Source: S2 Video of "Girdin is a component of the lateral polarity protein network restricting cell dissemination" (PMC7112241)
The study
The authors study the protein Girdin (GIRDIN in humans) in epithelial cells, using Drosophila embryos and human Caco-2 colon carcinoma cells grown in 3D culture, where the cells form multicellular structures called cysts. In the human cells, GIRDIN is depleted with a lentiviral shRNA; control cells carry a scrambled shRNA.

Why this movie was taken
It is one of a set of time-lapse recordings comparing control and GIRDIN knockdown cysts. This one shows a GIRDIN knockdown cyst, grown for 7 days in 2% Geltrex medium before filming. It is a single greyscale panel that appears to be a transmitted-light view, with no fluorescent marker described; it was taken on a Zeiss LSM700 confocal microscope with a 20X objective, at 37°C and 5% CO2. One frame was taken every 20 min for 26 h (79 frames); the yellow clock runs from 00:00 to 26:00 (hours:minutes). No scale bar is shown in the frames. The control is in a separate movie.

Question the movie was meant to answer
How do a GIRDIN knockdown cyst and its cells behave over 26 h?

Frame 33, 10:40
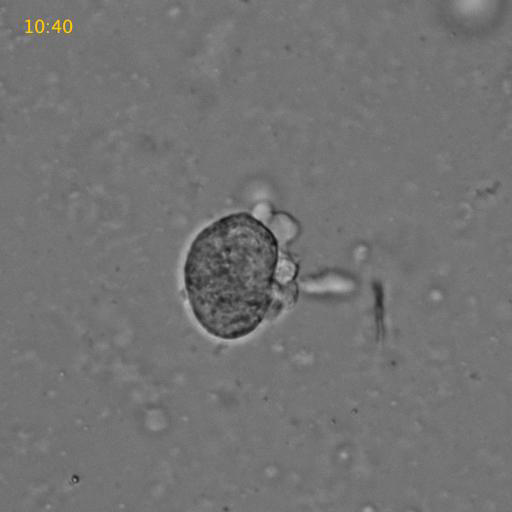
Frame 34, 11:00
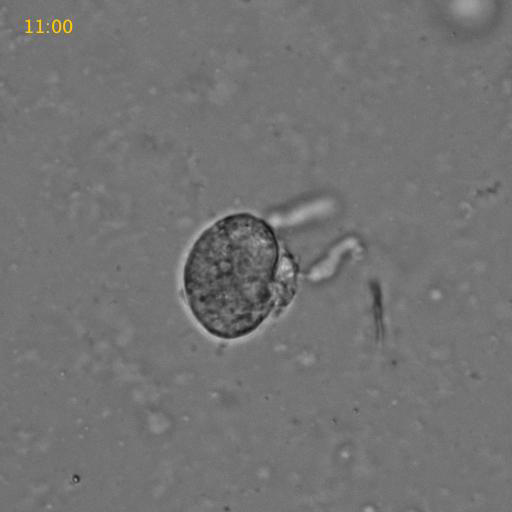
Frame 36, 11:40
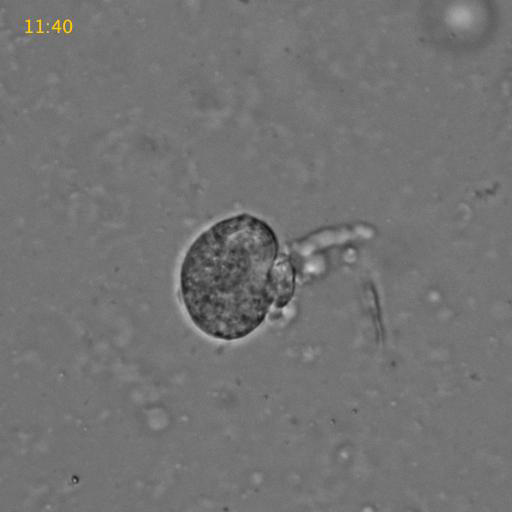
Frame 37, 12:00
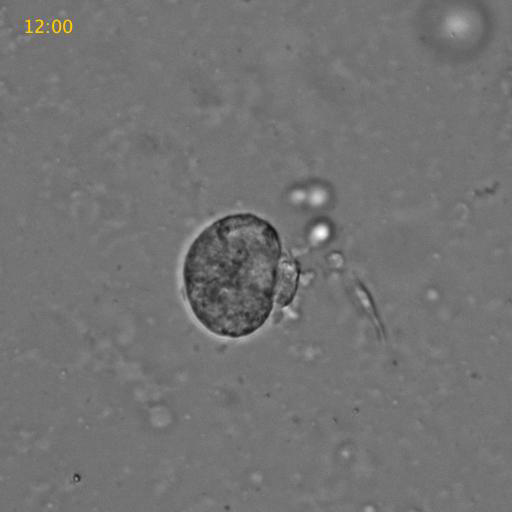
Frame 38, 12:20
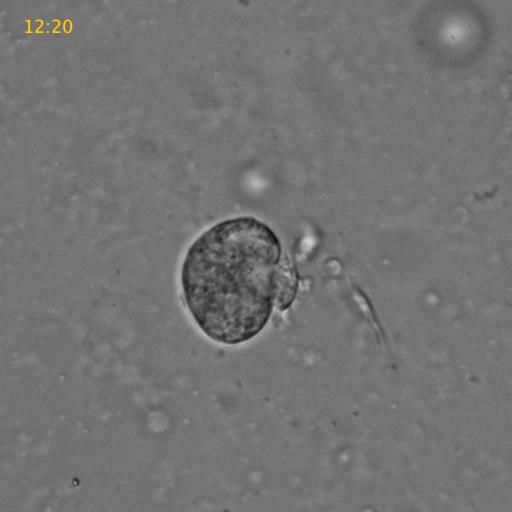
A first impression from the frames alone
Separate objects swing toward the cyst together while in-focus specks stay put. Frames: the spindle tilts and comes into focus, the round body shifts toward the cyst, and the distant blurred body also moves inward and changes focus, mostly between 11:20 and 12:20. The distant body later moves partly back, while the spindle remains tilted. Specks elsewhere barely move, so whole-field drift does not explain it. Inference: the cyst or its emerged cells may pull or release a gel layer at another depth over more than three cyst diameters, with part of the deformation being permanent. It follows the fold by more than an hour, so the emerged elongated bodies may be the source of the pull.

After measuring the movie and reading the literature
Gel moves toward a cyst shedding cells
In one GIRDIN-depleted cyst, nearby debris and gel texture first shifted as the cyst folded and then, when cells appeared outside an hour later, were drawn in towards the cyst and only partly moved back.

No test here identifies the force: there is no labelled matrix, depth stack or inhibitor, and only one cyst shows the full sequence.

In that cyst the surroundings are almost still for over nine hours. At frame 30 the cyst folds, narrows and lengthens, and nearby texture follows: inward at left and right, outward above and below. This is a squeeze set by the cyst's shape, not a pull. From frame 33, when elongated bodies appear on the right flank, the pattern changes. Every sector that can still be tracked moves inward, and an inward sink fits better than a squeeze alone in all five later frames fitted. In this second step the spindle swings from about 3 to 29 degrees, its round neighbour approaches, and the blurred body 2.6 cyst diameters away moves at least 26 px and sharpens. Small sharp specks nearby move about 1 px and keep their contrast, so neither drift nor refocusing explains it. The far body's sideways shift partly recovers; its new focus and much of the spindle's tilt persist.

The first reader's observation therefore stands, and so does the timing of the main pull about an hour after the fold, though a smaller shape-following movement begins with the fold. The reader's claim of more than three diameters is slightly too large.

Traction by the cyst or its emerging cells on a soft Geltrex layer is the likeliest account of the second step, but it is inferred. An emerged cell may also have touched the spindle and round body directly. The source of the pull cannot be located, because too few patches remain trackable on the right. Nor does the pull reliably precede exit: it leads in one of four events, coincides in two and lags in one.

Of three other movies, one repeats the effect: in S4, two of three tracked neighbours jump toward the cyst as it breaks up; the third could not be tracked. The control S1 shows about half a pixel at one extension, and S3 cannot be scored. One control cyst cannot show that GIRDIN matters.

The source paper's Figs 4 and 5, S2 and S3 Figs and the passages read do not mention gel displacement. The nearest known work opened shows cancer spheroids pulling collagen inward with long myosin-driven protrusions as cells exit, and cyst-driven matrix deformation is also known. What remains is a new setting and a squeeze-then-pull sequence in one cyst. Beads at several depths in many control and knockdown cysts, with myosin inhibition, would test it.

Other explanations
1. Passive following of the cyst's shape change: best account of step 1 (about 85% for f30-32), about 20% as the whole story. Against as whole: net inward sectors persist after the cyst re-rounds, and the largest motion of spindle and far body is at f36-38.
2. Direct contact or grabbing of the spindle and round body by an elongated cell at f33-36: about 40% as a contributor to that pair. It cannot directly explain left-side texture or the far body.
3. Independent crawling of the three objects: about 7% for the whole pattern. For: only three objects move more than 10 px, and spindle and round body may be live cells. Against: amorphous texture moves too, and all three are still for over 9 h before.
4. Drift, focus or magnification artefact: under 3%. Static specks and constant contrast oppose it; focus-scaling fits worse than a sink in all 13 frames fitted.
5. Fluid flow from lumen rupture: about 5%; sustained inward displacement for hours opposes it.

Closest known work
NEAREST: PMC10605924 (opened by keyword). Cancer spheroids extend 30-100 um protrusions through basement membrane that pull collagen inward by myosin II as cells exit. Same: inward matrix motion while cells leave. Differs: breast/oral cancer cells, collagen, gradual over 18-20 h, mechanism tested. Left as new: the setting (Caco-2 GIRDIN-knockdown cyst in Geltrex) and a stepwise squeeze-then-pull in one cyst.
- PMC12714399 (opened): MDCK cysts; bead-tracked matrix deformation rises with protrusions under HGF. Collagen, no Girdin.
- PMC7192581 (opened): far-field collagen displacement around contractile spheroids.
- PMC11078555 (opened): traction relates to cell escape from spheroids and explants.
- PMC8394122 (opened): contractile cells and basement-membrane stress at breast acini; elastomer.
- PMC8070162 (abstract opening only).
One search for Girdin with contractility/traction returned no Girdin paper.

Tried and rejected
- First-pull sink on the exit flank: a free sink gave x 284-308 at f30-32, but a squeeze model fits better, and up/down sectors move outward; dropped.
- Pull precedes every exit: 1 of 4 events; dropped.
- Global drift, focus, scaling: rejected. No repeated frames.
- Against a broad rigid layer: lower-right texture moves only 0.1-1.1 px throughout, and the dot near the spindle tail 1.2 px or less.
- A check, which used another patch grid, gave only 0.2-0.3 px at f31 with errors of about the same size, so the early step is small and sector-dependent.
- Many patches near the cyst or bodies fail to match after f33, especially right and upper-right; sector counts fall to 4-10.
- Cyst area after f32 includes emerged bodies and was not used. Round-body tracking after f36 and upper-body tracking after f32 failed.
- S3: inconclusive. Physical scale not relied on.

